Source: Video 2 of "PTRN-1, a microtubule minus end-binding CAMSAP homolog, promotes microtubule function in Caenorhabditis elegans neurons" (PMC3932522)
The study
The authors examine PTRN-1, the single worm member of the CAMSAP family, whose fly and human relatives bind microtubule minus ends. They ask where it sits in neurons of living worms and what it does for microtubules there.

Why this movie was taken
It is the second of two example time-lapse films of tagged PTRN-1 in the PVD neuron of an anaesthetised L4 larva. PTRN-1a fused to tdTomato marks where the protein is; it is also expressed in body wall muscle of the same animal. The accompanying diagram marks the PVD primary dendrite, tertiary dendrites, axon and body wall muscle; the PVD cell body is out of frame to the right. Single panel, shown with inverted contrast (dark = signal). Each frame is a maximum projection of a z-stack, 90 s apart, 27 frames, about 40 min; no clock is printed. The bar is probably 10 µm (value given for the diagram, not the movie). The exact strain is not stated for this movie.

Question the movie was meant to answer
How does the PTRN-1::tdTomato signal in PVD neurites behave over tens of minutes, if it changes at all?

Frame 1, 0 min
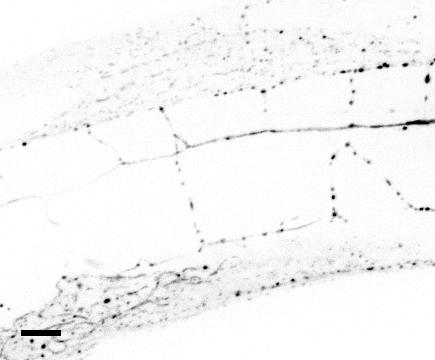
PVD is a sensory neuron that spreads a branched dendritic tree over the worm's body wall. A primary dendrite runs along the body, secondary branches leave it roughly at right angles, and tertiary branches follow the body wall muscle bands. Microtubules support these neurites and carry transport. Relatives of PTRN-1 bind microtubule minus ends and protect them from disassembly, so stable PTRN-1 foci in PVD could mark anchored or stabilised minus ends. Cargo-like particles should instead travel, and a freely exchanging pool should make spots fade and reappear. Following the foci for 40 min tests persistence and movement, though a steady spot could still exchange molecules.

At the start, PTRN-1 is already unevenly distributed. It lines the primary dendrite almost continuously, most strongly toward the off-frame cell body and more weakly distally, which may reflect more microtubules or simply more protein in a thicker process. In the side branches and tertiary dendrites it sits in discrete puncta of unequal brightness, with little signal between them. A punctate row beside the lower muscle is probably the axon. Muscle, which also expresses the fusion, carries small puncta and, in the lower band, winding filaments, suggesting binding along microtubules, perhaps promoted by overexpression. One frame cannot show whether any focus is fixed.

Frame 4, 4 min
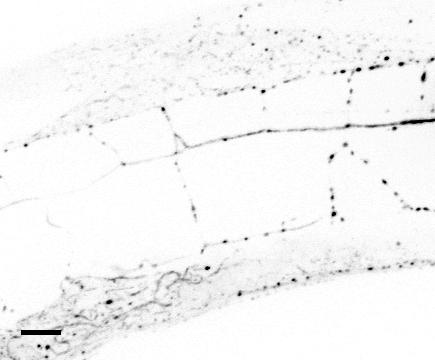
PVD holds most of its PTRN-1 foci in place over these 4 min. Puncta along the side branches and the probable axon keep their order, spacing and relative brightness while the whole animal shifts slightly, and PTRN-1 still lines the primary dendrite. This argues against most foci being cargo in transit and fits attachment to stable microtubules, though molecules could still exchange within a fixed spot.

A few foci do rearrange. In the upper tertiary dendrite, a closely paired focus separates over successive frames: one part ends up just outside the row, while the other approaches its neighbour and blends into a short streak. A focus beside the primary dendrite slips distally by perhaps 1.5 µm, mostly before 3 min, far slower than typical motor transport. In the long lower branch, an elongated spot resolves into two that move about 3 µm apart by 3 min. By 4 min the outer one has come partly back and the pair is joined by a streak, while the weak puncta beyond fade, so this separation is brief and reversible. Local microtubule sliding or reshaping of the neurite could explain such shifts. Muscle signal changes more, but slight movement or refocusing may contribute.

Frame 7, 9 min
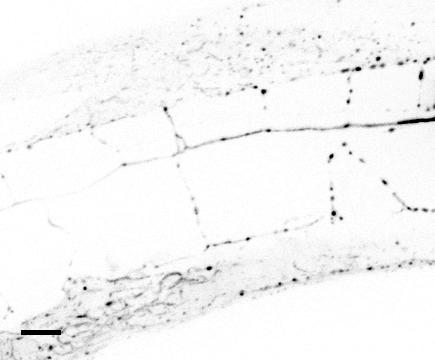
PVD keeps most PTRN-1 foci in place to 9 min: the probable axon, the primary dendrite and most side-branch puncta retain their pattern. The moving minority is clearest in the tertiary dendrites and side branches, which suggests local rearrangement of some microtubule-bound PTRN-1.

In the upper tertiary dendrite, a weak punctum beside a bright focus brightens almost threefold at 6 min without moving, as the nearby streak loses a similar amount of signal; by 8 min punctum and focus form one larger spot. PTRN-1 from the streak therefore probably moved in, and fresh accumulation is less likely. The focus lying just outside the row creeps a further 2 µm or so distally past stationary neighbours. A side-branch punctum near the cell body stays still until 8 min, then steps about 2 µm toward the primary dendrite, while one in the long lower branch slides a similar distance away from it. Opposite directions argue against whole-animal drift; microtubule sliding or intermittent motor pulling could produce them.

At the bend of the long lower branch, PTRN-1 lying just beyond the corner draws back into the bend. In another lower branch, a punctum gives way to a thin line, perhaps as PTRN-1 redistributes along the neurite.

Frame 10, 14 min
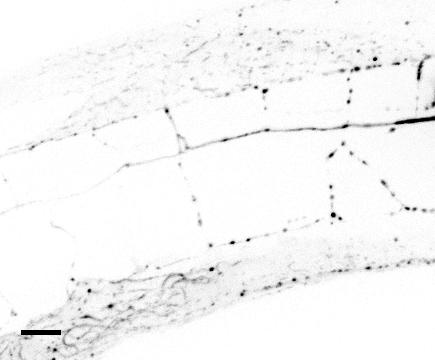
PVD still keeps most PTRN-1 foci in place, but a few stretch, step or regroup. The largest change comes between 12 and 14 min in an upper side branch near the cell body. A compact focus about 2 µm long, nearly still until then, elongates into a streak roughly 5 µm long that reaches the tertiary dendrite, while the neighbouring tertiary foci lose their separate outlines. Material may have spread along the microtubules or merged with those foci. Reshaping of the neurite could also contribute. Lower in the same branch, the punctum that had stepped toward the primary dendrite spreads into a faint line by 10 min.

In the long lower branch, a punctum slides about 3 µm away from the primary dendrite by 10 min, then stops. This step and pause fits intermittent pulling or microtubule sliding better than sustained transport. The thin line seen earlier in the lower branch resolves into separate puncta by 10 min, so PTRN-1 can apparently regroup into foci within minutes. Elsewhere in the upper tertiary dendrite, one focus gradually weakens, so persistence is not universal.

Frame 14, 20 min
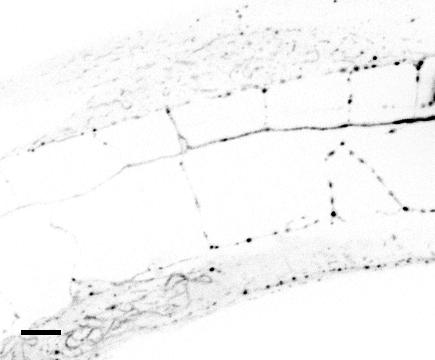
PVD now gathers spread PTRN-1 back into foci. In the upper side branch near the cell body, the streak becomes beaded by 15–16 min. By 20 min most of its PTRN-1 sits in a cluster at the tertiary junction, with a separate punctum below. The branch keeps its course, so redistribution along it explains the streak better than neurite reshaping.

The lower branch nearer the cell body shows both directions: its bright mid-branch focus dims and spreads into weaker puncta, while a pair at its bend fuses into one strong focus by 18 min. In the tertiary dendrite of the long lower branch, one focus disappears by 15 min. Its neighbour on one side nearly doubles in brightness, and a new punctum appears beside the bend focus on the other side. The two gains together roughly equal the loss, so the focus probably split and its parts moved about 4 µm in opposite directions within 90 s. The new pair at this bend stays double to 20 min. Other puncta slide 1–3 µm, some toward the primary dendrite and some away, consistent with local pulling or short microtubules sliding.

The focus outside the upper row has stopped creeping. The primary dendrite and probable axon barely change, so the foci there seem more firmly held, although dense signal could hide movement in the dendrite.

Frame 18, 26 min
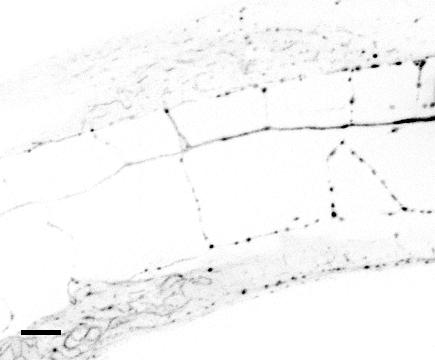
PVD keeps redistributing PTRN-1 within its branches. The cluster at the upper junction near the cell body spreads into both tertiary arms by 22 min and stays splayed. The punctum below weakens and slides almost 2 µm toward the primary dendrite, so the gathering seen earlier was not an endpoint. Further along this dendrite, two small foci give way to one strong focus, probably by merging, while another stretches at 22–24 min and compacts again by 26 min.

In the two neighbouring lower branches, puncta near the far ends slide 1–1.5 µm away from the primary dendrite, yet the bright foci at the ends hold. Higher in one of them, a punctum slides 1.5–2 µm the other way. Neighbouring microtubules may therefore be anchored differently, with sliding or intermittent pulling acting on the looser ones. The pair at the bend of the long lower branch closes into one focus between 21 and 24 min.

The primary dendrite keeps its bright foci at constant spacing, and most probable axonal foci persist, again suggesting firmer attachment there. One of those dendritic foci, however, is parting from the base of the second upper side branch: the branch now joins the dendrite almost 2 µm closer to the cell body. The dendrite's microtubule array may be shifting relative to its branches, or the branch base itself may be moving.

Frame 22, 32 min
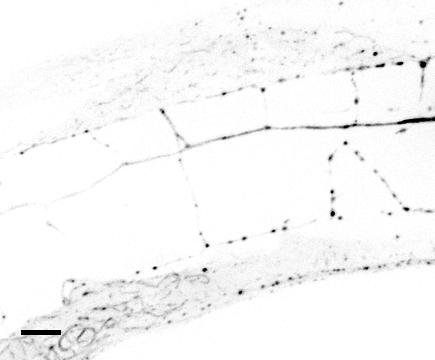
PVD pulls the splayed PTRN-1 at the upper junction near the cell body back into one compact focus by 30 min, while the punctum below draws out into a thin streak running down the branch. This junction has now gathered, spread and gathered again, so it probably holds PTRN-1 without fixing its arrangement. The next tertiary junction does the opposite: its focus blurs into a weak streak between 28 and 30 min.

In the tertiary dendrite of the long lower branch, the two foci at the end nearer the cell body close into one by 28 min. By 30 min that focus is gone, leaving a faint line, and the next focus toward the bend has more than doubled in brightness. Its PTRN-1 probably moved about 5 µm to join that neighbour within 90 s, although the path was not sampled.

In one of the two neighbouring lower branches, a punctum stays beside the bright terminal focus until 28 min, then steps about 1.5 µm toward the primary dendrite, dims and stops. Puncta there were sliding outward before, so direction is not a fixed property of a branch, which fits intermittent pulling or sliding of short microtubules.

The primary dendrite and probable axon still hold their pattern, though the base of the second upper side branch now lies about 2.5 µm from the dendritic focus it once met.

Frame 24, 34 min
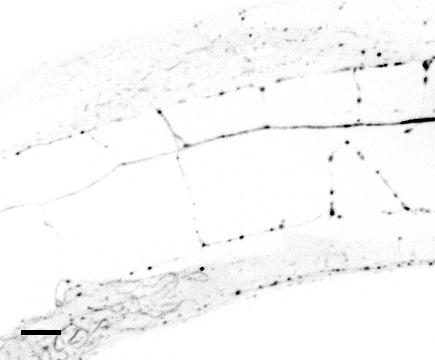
PVD condenses the stretched PTRN-1 in the upper side branch near the cell body: by 33 min the thin streak below the junction has a distinct punctum with a faint tail, and by 34 min the punctum remains just below the junction with the tail almost gone. The junction focus persists, so the material alternates between spread and compact forms without leaving the branch.

In one of the two neighbouring lower branches, the small punctum that had stepped toward the primary dendrite reverses. It moves roughly 2 µm back by 33 min and partly blends with the bright terminal focus by 34 min. A return along the same path suggests a tether, or opposing forces on a short microtubule, rather than directed cargo delivery. In the other branch, a mid-branch punctum smears and fades to a weak line while its neighbours persist; spreading or local release could explain this.

The primary dendrite and probable axon keep their foci in order, while the body region in view slowly lengthens and carries the side branches near the cell body proximally.

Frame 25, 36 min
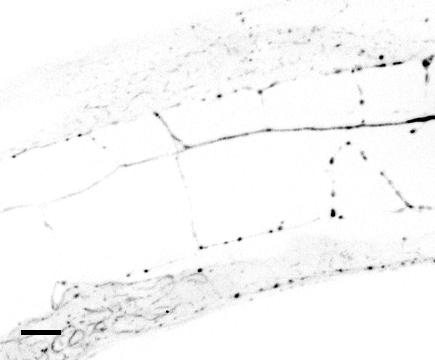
PVD spreads PTRN-1 at one junction while condensing it at another, within a single 90 s interval. In the neighbouring lower branch nearer the cell body, the bright junction focus weakens and draws out, and the punctum just above it gives way to a streak along the branch. The small foci in one tertiary arm also become a faint line. Other puncta nearby stay compact, so general motion blur is an unlikely cause; PTRN-1 probably slid or redistributed along the neurite. The body lengthens in the same interval, spreading the probable axonal foci about 4% further apart, so stretching of the neurites may have helped pull PTRN-1 out.

The second upper junction does the reverse, as its weak streak resolves into separate foci. Further distally, a short streak slides about 1 µm toward a focus that holds its place. Below the upper junction near the cell body, the punctum that had just condensed lengthens and weakens again, so compaction is still reversible there.

The probable axon keeps its foci in order even as it is stretched, supporting firmer or denser attachment than in the side branches. The primary dendrite also keeps its bright foci at nearly the same spacing, although the second upper side branch now joins it more than 3 µm proximal to the focus once at its base.

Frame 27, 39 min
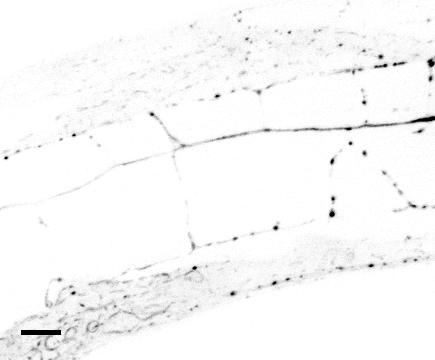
PVD regathers PTRN-1 in several branches while spreading it in others. Below the upper junction near the cell body, the lengthened punctum is compact again by 38 min. In the lower branch nearer the cell body, a double spot becomes one focus and the streak resolves into puncta by 39 min, so spreading there reversed within about 3 min.

In its neighbour, the small spot beside the terminal focus disappears by 38 min, by merging or loss, and the mid-branch punctum then slides about 1 µm outward. The long branch's bend focus dims and smears between 38 and 39 min, and two foci in its distal tertiary arm give way to faint lines, while two foci in its other arm merge into one brighter focus. Nearby foci stay sharp, so local redistribution is likelier than blur, but the body is still lengthening and may be pulling on these neurites.

The probable axon keeps its order of foci to the end, and the primary dendrite keeps its bright ones, now about 4 µm from the base of the second upper side branch. PTRN-1 is thus persistent in those two neurites. In the side branches and tertiary dendrites most foci hold from one frame to the next, but small, often reversible steps, merges and splits leave few of the smaller ones where they began. Local microtubule sliding or pulling probably explains this better than cargo transport; molecular exchange remains untested.

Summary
PVD's neurites carry PTRN-1 in two patterns. It lines the primary dendrite almost continuously, and it forms discrete foci in side branches, tertiary dendrites and the probable axon. From 0 to 39 min the probable axon keeps most of its foci in order and the primary dendrite keeps its bright ones. In the branches most foci hold from one 90 s frame to the next, but only a few strong ones, such as the terminal focus of one lower branch, last throughout.

The rest rearrange step by step. Foci move 1–3 µm in either direction, pause, merge or split. Twice in the long lower branch's tertiary dendrite, a lost focus is balanced by gains about 4–5 µm away one frame later, so material probably moved without loss. Near the cell body, an upper side-branch focus stretches into a streak about 5 µm long at 12–14 min, gathers at the tertiary junction by 20 min, splays by 22 min and is compact again by 30 min. A lower branch spreads its PTRN-1 at about 36 min and regathers it by 39 min.

If PTRN-1 binds minus ends as its relatives do, the lasting foci could be anchored microtubule ends. The moving ones could be short microtubules being slid or pulled. Microtubules are not labelled here, so this is inference. The body also shortens by about 8% to 20 min and lengthens by about 13% afterwards, so outside stretch may add to the late changes.

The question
PVD's PTRN-1 is stable over tens of minutes in the axon and primary dendrite, and slowly but repeatedly rearranged in finer branches. The movie answers this partly. Roughly 80–90% of branch foci have a match within 0.75 µm one frame later, yet by 39 min matches to the starting pattern are close to chance in most branches, while the axon stays clearly similar. Rearrangement is clearest at the upper junction near the cell body. Other work found PTRN-1 puncta in mature PVD mostly immobile, with a few slow anterograde ones (PMC9714909). I saw no sustained cargo-like runs, but 90 s sampling would miss fast transport. Dense signal could hide movement in the primary dendrite. The movie cannot show molecular exchange within foci, or whether they sit on minus ends, and it follows one animal expressing a tagged protein.

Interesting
1. PTRN-1 foci in side branches and tertiary dendrites stretch, split and regather, while those in the probable axon keep their order even as the body stretches. Microtubules may be anchored more loosely in fine branches. I am fairly sure of the difference, but not of its cause. Test: image faster with labelled tubulin, and compare motor mutants.

2. A bright PTRN-1 focus in the primary dendrite starts at the base of a side branch and ends about 4 µm distal to it, while its spacing to the next bright dendritic focus changes by only a few per cent. The dendrite's microtubule bundle may be stiff and slide inside the neurite as the body lengthens, or the branch base may move. PTRN-1 often sits at branch junctions and bends, so such sites may gather it without fixing it. I am fairly sure of the separation, less sure which part moves. Test: add a membrane marker and labelled tubulin while gently stretching or bending the worm.

3. Body wall muscle shows winding PTRN-1 filaments and, from about 14 min, closed loops that are smaller by 39 min. PTRN-1 may coat microtubules that bend or slide, perhaps because it is overexpressed. I am sure of the filaments and loops, but less sure of the cause because focus and position shift. Test: tag endogenous PTRN-1 alongside tubulin.

